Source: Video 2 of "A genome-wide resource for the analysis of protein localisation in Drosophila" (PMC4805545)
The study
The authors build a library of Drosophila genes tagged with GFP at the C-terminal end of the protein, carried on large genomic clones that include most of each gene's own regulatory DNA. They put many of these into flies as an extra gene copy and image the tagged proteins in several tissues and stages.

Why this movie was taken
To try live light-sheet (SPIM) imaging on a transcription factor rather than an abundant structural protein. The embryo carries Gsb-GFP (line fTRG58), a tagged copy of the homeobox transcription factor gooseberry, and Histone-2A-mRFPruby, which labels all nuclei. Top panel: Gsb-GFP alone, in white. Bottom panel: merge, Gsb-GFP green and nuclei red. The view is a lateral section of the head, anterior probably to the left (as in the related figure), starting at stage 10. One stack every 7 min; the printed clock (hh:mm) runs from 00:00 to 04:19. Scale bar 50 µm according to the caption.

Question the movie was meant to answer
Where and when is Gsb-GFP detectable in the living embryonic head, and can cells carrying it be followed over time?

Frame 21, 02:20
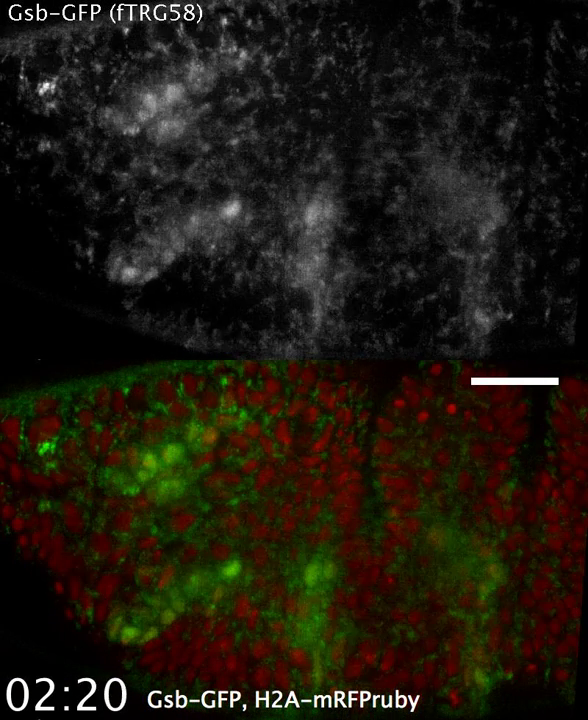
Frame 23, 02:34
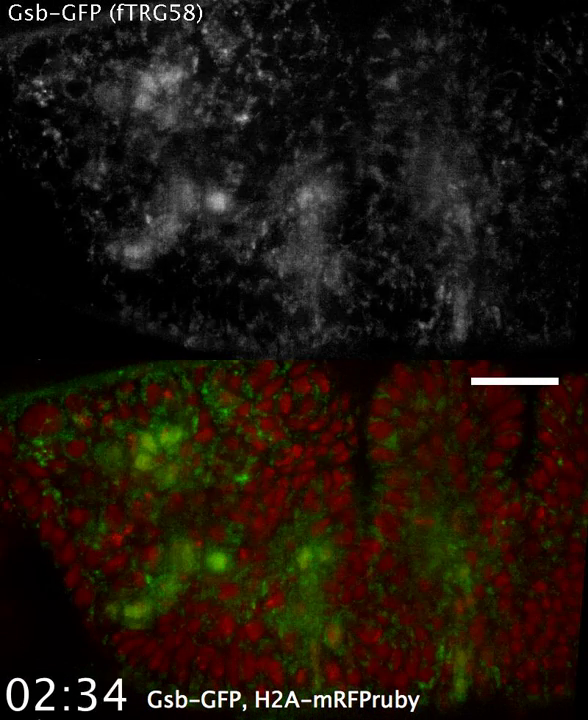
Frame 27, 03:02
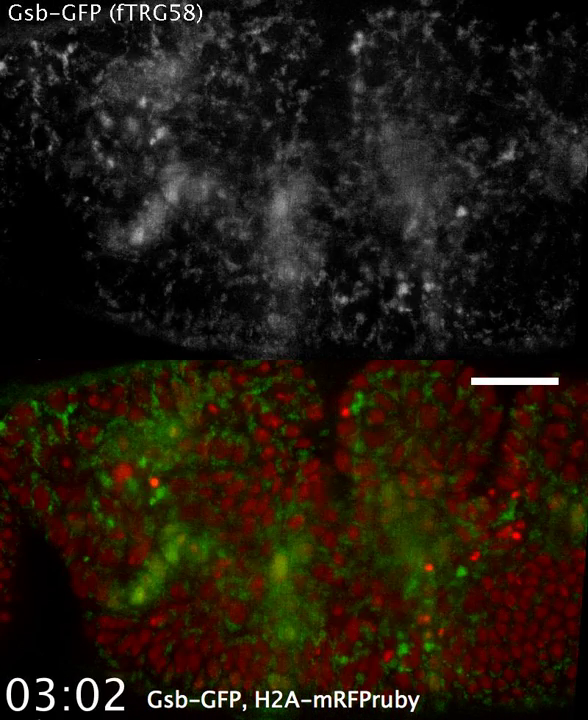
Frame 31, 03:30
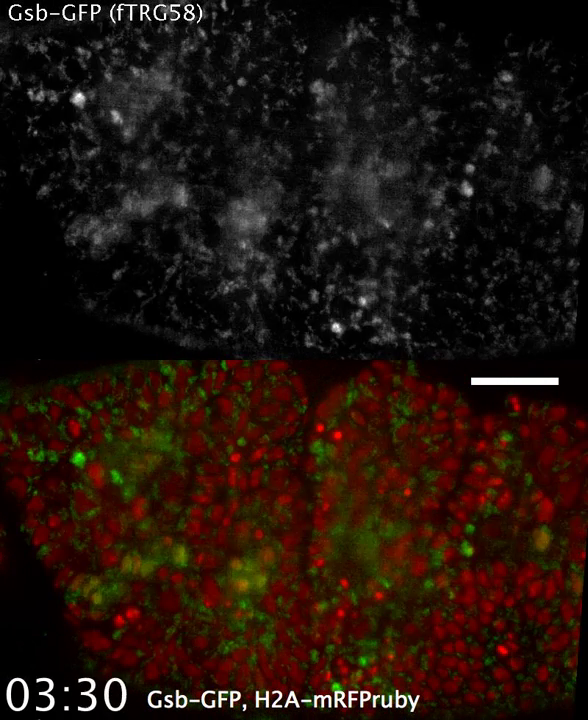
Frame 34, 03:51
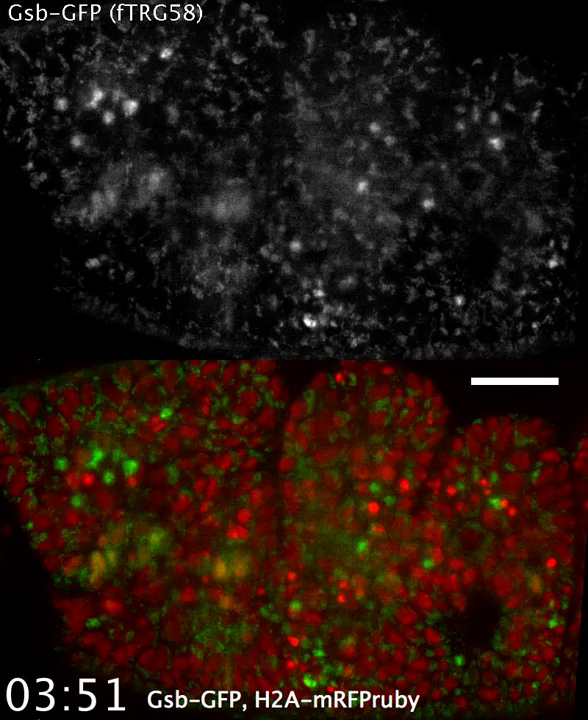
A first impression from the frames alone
Condensed H2A bodies line one wall of the segmental furrow. Seen: from about 02:41-02:48, compact H2A-bright bodies appear on the posterior wall of the furrow and recur there through about 03:44, while the facing anterior wall carries few at first. The notes report scattered dying cells but not this one-sided placement. Known: in Drosophila the Hox protein Deformed activates reaper in anterior maxillary cells, and this local death helps maintain the mandibular-maxillary boundary. Inference: if this is that boundary, the bodies may be patterned boundary apoptosis and not general damage, and the flanking Gsb stripes would then be mandibular and maxillary. Mitoses at the apical surface of a folded epithelium could also give bright bodies along a wall, but should appear on both walls.

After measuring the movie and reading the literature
Few dying cells on one furrow wall
In one living fly embryo, about two to four bright, shrunken and probably dying nuclei sat on the rear wall of a fold in the head and none on the front wall, which is too few to show a pattern but fits cell death already described at a boundary of this kind.

What would decide the cause cannot be tested here: there is no caspase, Deformed or Engrailed marker, no second plane, no second embryo and no low light dose. What follows separates what is seen from what is inferred.

The fly head folds into lobes at stages 11-12, when developmental cell death also begins. The first reader saw condensed nuclei lining only the rear wall of the main furrow and proposed patterned boundary death.

The one-sidedness is real in this plane, but "lining" is too strong. With the furrow traced and the threshold scaled per frame, the rear wall has 10 body-sightings in 9 frames (25-33) and the front wall none in frames 22-33. Frame 24 has none, and frames 34-36 have none on either wall. Several steps fit the same body drifting with the tissue, others do not, and two bodies coexist once, so this is about two to four cells. That number alone could fall on one wall by chance.

Several measurements go against a special wall. At a looser threshold the front wall has single bodies in four of the frames. Ninety-two of 102 sightings in frames 24-33 lie elsewhere. The next furrow shows no such imbalance: one rear and no front sighting in seven frames. For a special wall: no band placed elsewhere reached the same left-right difference. That test was designed after the finding and is inflated by persistent bodies.

The bodies look like dying nuclei, small, round and 2.1-2.8 times the bright-nucleus level. Mitosis, light damage and macrophage-borne corpses remain possible. Green compact bodies lie nearer the red ones than chance, but their nature is unknown.

The furrow lies between the third and fourth Gsb domains, and a placode-like cluster lies behind and below. This points to the mandibular-maxillary furrow, by inference. The rear wall would then be the anterior maxillary margin, where reaper is known to be expressed under Deformed and where the boundary depends on it (PMC2646128). In wild-type epidermis at large, death is infrequent near segment boundaries (PMC6231689), so no wider claim is made.

The source paper, in the text searched and in Figure 4 and its two supplements, does not report this. The other embryo movies lack a nuclear label.

Conclusion: two to four probably dying cells on one wall in one embryo, slightly better explained by scattered developmental death than by the known boundary programme. Nothing new is established.

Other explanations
(1) Sporadic developmental death falling by chance on one wall, about 45%, the leading single reading. For: 92 of 102 sightings lie elsewhere; only 2-4 cells; nothing comparable at the next furrow. Against: no placebo band elsewhere matched the furrow's left-right difference, but that rests on persistent bodies. (2) Deformed-reaper boundary death, about 30%: see best explanation. Against: no marker, few cells, ends by frame 34. (3) Light damage, about 10%. For: bodies increase with imaging time; 17.5 mW at 488 nm and 4 mW at 561 nm every 7 min. Against: folds and the pit continue to form. Untested without a low-dose control. (4) Mitosis, about 8%. For: a metaphase-like bar in frame 23, an elongated doublet in frame 30 and two bodies in frame 31 that could be anaphase products. Against: round, very bright bodies that match drift over three frames (25-27, 14 min), though no single body is tracked for the full 56 min. (5) Corpses carried by macrophages from elsewhere, about 7%. For: a green compact body sits beside the red one in frames 25-28; red bodies lie closer to green ones than random tissue does (median 20 vs 36 px; 25% vs 12% within 14 px, n=130). Against: green bodies are numerous (23-43 per frame) and of unknown nature. Display: red brightens through the movie (p99 78 in frame 5 to 185 in frame 38); thresholds were scaled per frame. Unequal tilt or depth of the two walls is not excluded.

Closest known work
PMC2646128 (opened, passages) is nearest: reaper RNA is expressed at stage 11 in the anterior maxillary segment under Deformed and cofactors, and the maxillary-mandibular boundary depends on proper reaper activity. Same: the side of the furrow and roughly the stage, if the furrow is named correctly. Differs: fixed RNA and mutants there; live condensed nuclei without identity markers here. Left as new: only a live glimpse of 2-4 bodies, which is not a new result. Lohmann et al. 2002 (Cell 110:457), the original, was not opened; seen only as a citation. PMC6231689 (opened, passages): in wild-type epidermis caspase-positive cells are infrequent near segment boundaries and more abundant mid-segment; this goes against a general boundary rule. PMC4128758 (not opened, search result): phototoxicity in live fly embryos under multiphoton light.

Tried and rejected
Counting each sighting as an event: rejected, as the same bodies recur. Detection by ratio to the local median: dropped because the dark furrow lowers the local background and ordinary nuclei were marked. The next furrow as internal control: first judged by eye, then counted: 1 posterior and 0 anterior sightings in 7 frames, so no repeat. Frames 34-36 counted at the first furrow: 0 on both walls at 1.7x. Repeat in other movies: no nuclear marker.

